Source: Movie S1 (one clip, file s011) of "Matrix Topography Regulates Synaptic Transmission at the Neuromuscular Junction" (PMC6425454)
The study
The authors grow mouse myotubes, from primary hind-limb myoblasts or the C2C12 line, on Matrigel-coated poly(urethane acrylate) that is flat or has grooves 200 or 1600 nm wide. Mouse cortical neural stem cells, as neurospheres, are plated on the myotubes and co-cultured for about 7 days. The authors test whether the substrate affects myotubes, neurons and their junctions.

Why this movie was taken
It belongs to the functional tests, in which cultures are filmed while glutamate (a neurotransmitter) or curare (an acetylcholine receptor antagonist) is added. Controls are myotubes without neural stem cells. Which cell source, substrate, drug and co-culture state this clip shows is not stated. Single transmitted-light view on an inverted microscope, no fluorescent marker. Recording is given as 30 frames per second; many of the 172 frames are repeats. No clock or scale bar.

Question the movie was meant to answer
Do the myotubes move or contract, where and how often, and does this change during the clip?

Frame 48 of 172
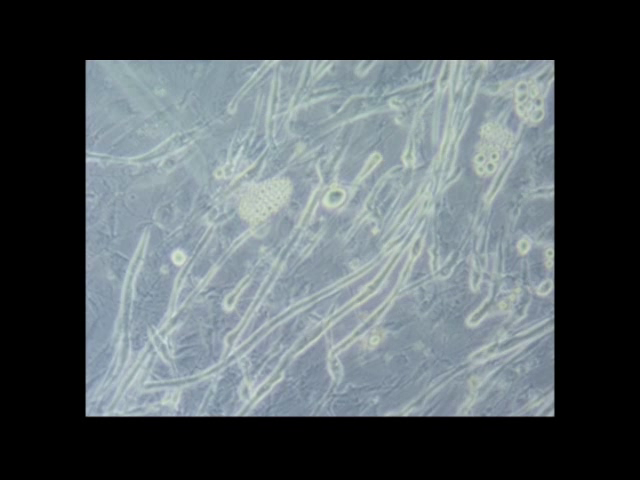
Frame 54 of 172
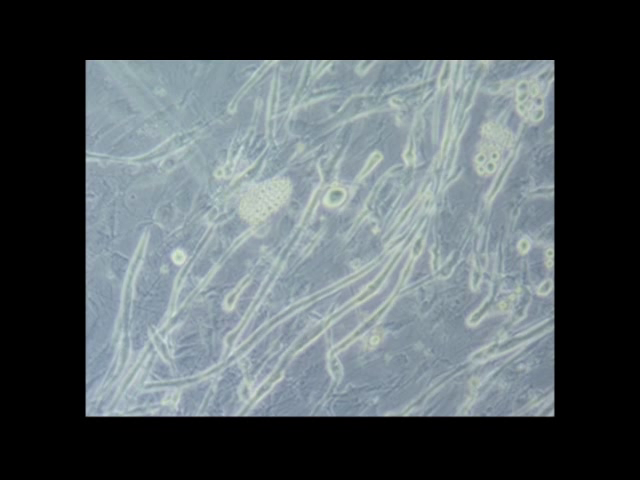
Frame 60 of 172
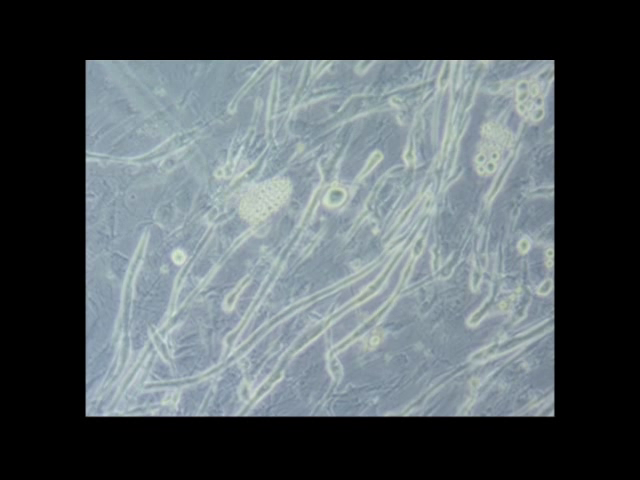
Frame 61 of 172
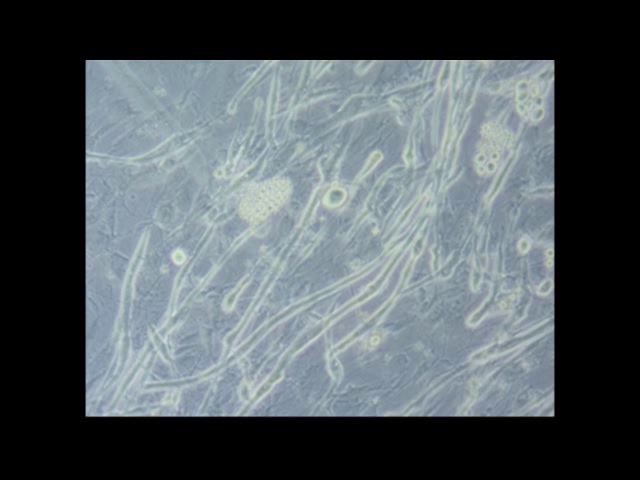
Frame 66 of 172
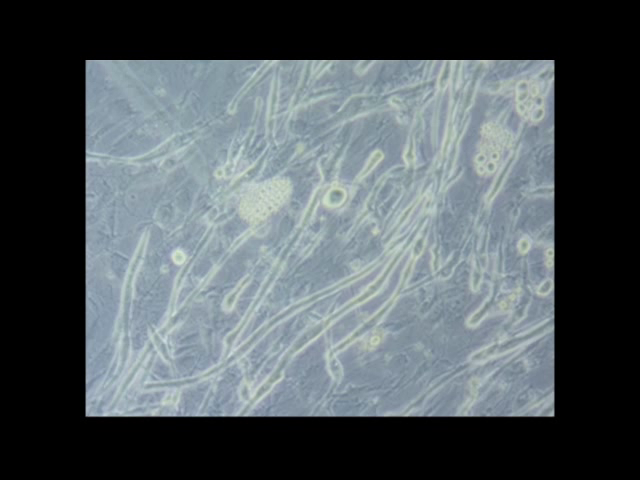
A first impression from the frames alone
Local twitching stops after the shared contraction and does not resume in about 4 seconds. Seen: the bundle twitched three times and the right-hand tube once in the first 1.6 s, then no twitch is visible to the end. At the earlier rate several would be expected. Known: lasting depolarization inactivates sodium channels and desensitizes acetylcholine receptors, and strong activity can deplete calcium stores or cause after-hyperpolarization. Inference: the event that synchronized the sheet may also have silenced its pacemaking. A resting level with tubes lengthening argues against fused firing. With only three bundle beats beforehand, a natural pause between bursts is possible.

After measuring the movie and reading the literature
Muscle twitching stops when curare is probably added
Cultured muscle fibres that were twitching about twice a second all moved together once and then lay still for the last three seconds or so of the clip, which very probably shows the paralysing drug curare being added, a result the paper itself plots.

The twitching really does stop, but the paper very probably stopped it with curare and plotted this clip. Two things could not be tested: no addition of plain liquid was filmed, and the file carries no label, so the cause is inferred.

Seen. The clip holds about 29 real images, 5 per second. The bundle twitches at 0.37, 0.97 and 1.37 s. At frame 48, 75% of blocks move without a common direction. From about 2.4 s no more than 1.5% move. Shifts of 1 px or more injected into the quiet frames were found in 16 of 16 cases, 0.5 px in 7 of 16, so twitches like the early ones are absent, but tiny or very brief ones could be missed. The sheet had not fully relaxed: 29% of the peak displacement remained. For the right-hand tube the silence means nothing, because it can be quiet for 7.2 s in another clip.

A natural pause? Clip s008 shows the same field. Over 10 s single blocks paused up to 2.8 s, but the field as a whole never fell quiet for a comparable time. A pause is unlikely, not impossible. By file order s008 is the glutamate test, so adding a drug need not stop the cells.

Curare? Twelve AVI files match the twelve rows of Table 1, which puts s011 at C2C12, flat, curare, 2 seconds. Myotube alignment agrees in 5 of 5 clips viewed. Figure 8E flat shows the arrow at about 1.3 s, a 100% spike at 1.6 s and near-silence, as measured here.

Do other curare clips agree? Two of three, s007 and s012, twitch, move together and fall quiet; s013 moves too little beforehand to be scored. Against the reading, s007 moves again at 7.6 s, s012 is quiet for only about its last second, and event times in both differ from the plotted ones by up to half a second.

The first reader's idea, that the shared contraction silenced its own pacemaking, is unnecessary and untested. Curare halting innervated myotubes is known from PMC6444989 and PMC7599749, besides the source. Nothing about the stop is new.

What remains open is the field-wide movement, present in 4 of 4 clips assigned to curare and 0 of 2 to glutamate. Brightness changes over the field accompany it in three of the four, which favours disturbed liquid; brief excitation by curare is possible. Adding plain medium to the same field would decide.

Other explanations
1. The shared contraction silenced its own pacemakers (first reader). About 0.05 as main cause. For: in 3 of 3 scorable curare clips the quiet follows a field-wide movement, and relaxation here is incomplete. Against: a known receptor blocker, plotted as added about 0.3 s before the event, suffices. Untested directly.
2. Natural pause. About 0.05. For: only three beats beforehand; s013's assigned pre-drug period has long spells with almost no motion (2.4-8 s, mostly 0-4% of blocks over 0.25 px); single blocks in s008 pause up to 2.8 s, the club tube 7.2 s. Against: no comparable field-wide pause in 10 s of the same field.
3. Liquid or pipette disturbance. About 0.1 for the silence; about 0.4 that it contributes to the shared movement. For: the brightness change over cell-poor ground; shading jumps with movement in s007 and s013. Against: convergent displacement decaying over seconds; the glutamate addition in s008 gives neither field-wide movement (maximum 24.7% of blocks) nor a stop, but volume and position of addition may differ.
4. Splice, repeats or focus loss. About 0.01: exposures continue to the end, sharpness measure 26-28 throughout.
5. Fused firing. Low: displacement decays smoothly; 29% residual leaves some lasting tone, or incomplete mechanical recoil, possible.

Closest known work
Nearest: PMC6425454 (source, opened): the same result, very probably from this clip. Nothing about the stop is left as new.
PMC6444989 (opened): mouse motor neurons with engineered muscle rings; glutamate, then 25 uM tubocurarine, contractions halted. Differs in 3D tissue; no shared contraction mentioned in the passages read.
PMC7599749 (opened): human myotubes with rat spinal cord explants, beating at about 1.2 Hz; 8 uM tubocurarine gave an immediate halt with slow partial recovery. Differs in cells and longer follow-up.
PMC4672046 (opened): cholinergic agonist depolarizes stem-cell-derived myotubes; no curare halt in the passages found.
Seen in searches only, not opened: PMC9738074, PMC6319706.

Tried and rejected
The first flow map included the black border and gave false edge motion; redone on the cropped field. Raw frame differences are confounded by a codec refresh every 12 frames, so one settled frame per exposure was used. Rigid shift as the event: rejected (resultant 0.04). Order of recording of s008 and s011: s011's start is closest to s008's end by median (0.18 px) but not by rms, so left open. s013 rescored at a 0.25 px threshold: still no clear baseline to stop. A first combined sensitivity run gave no output and was rerun. My earlier '3 of 3 curare clips stop' was too wide and is now 2 of 3 plus this clip. Searches for stretch-evoked contraction, natural pauses and weak curare agonism found no direct precedent.

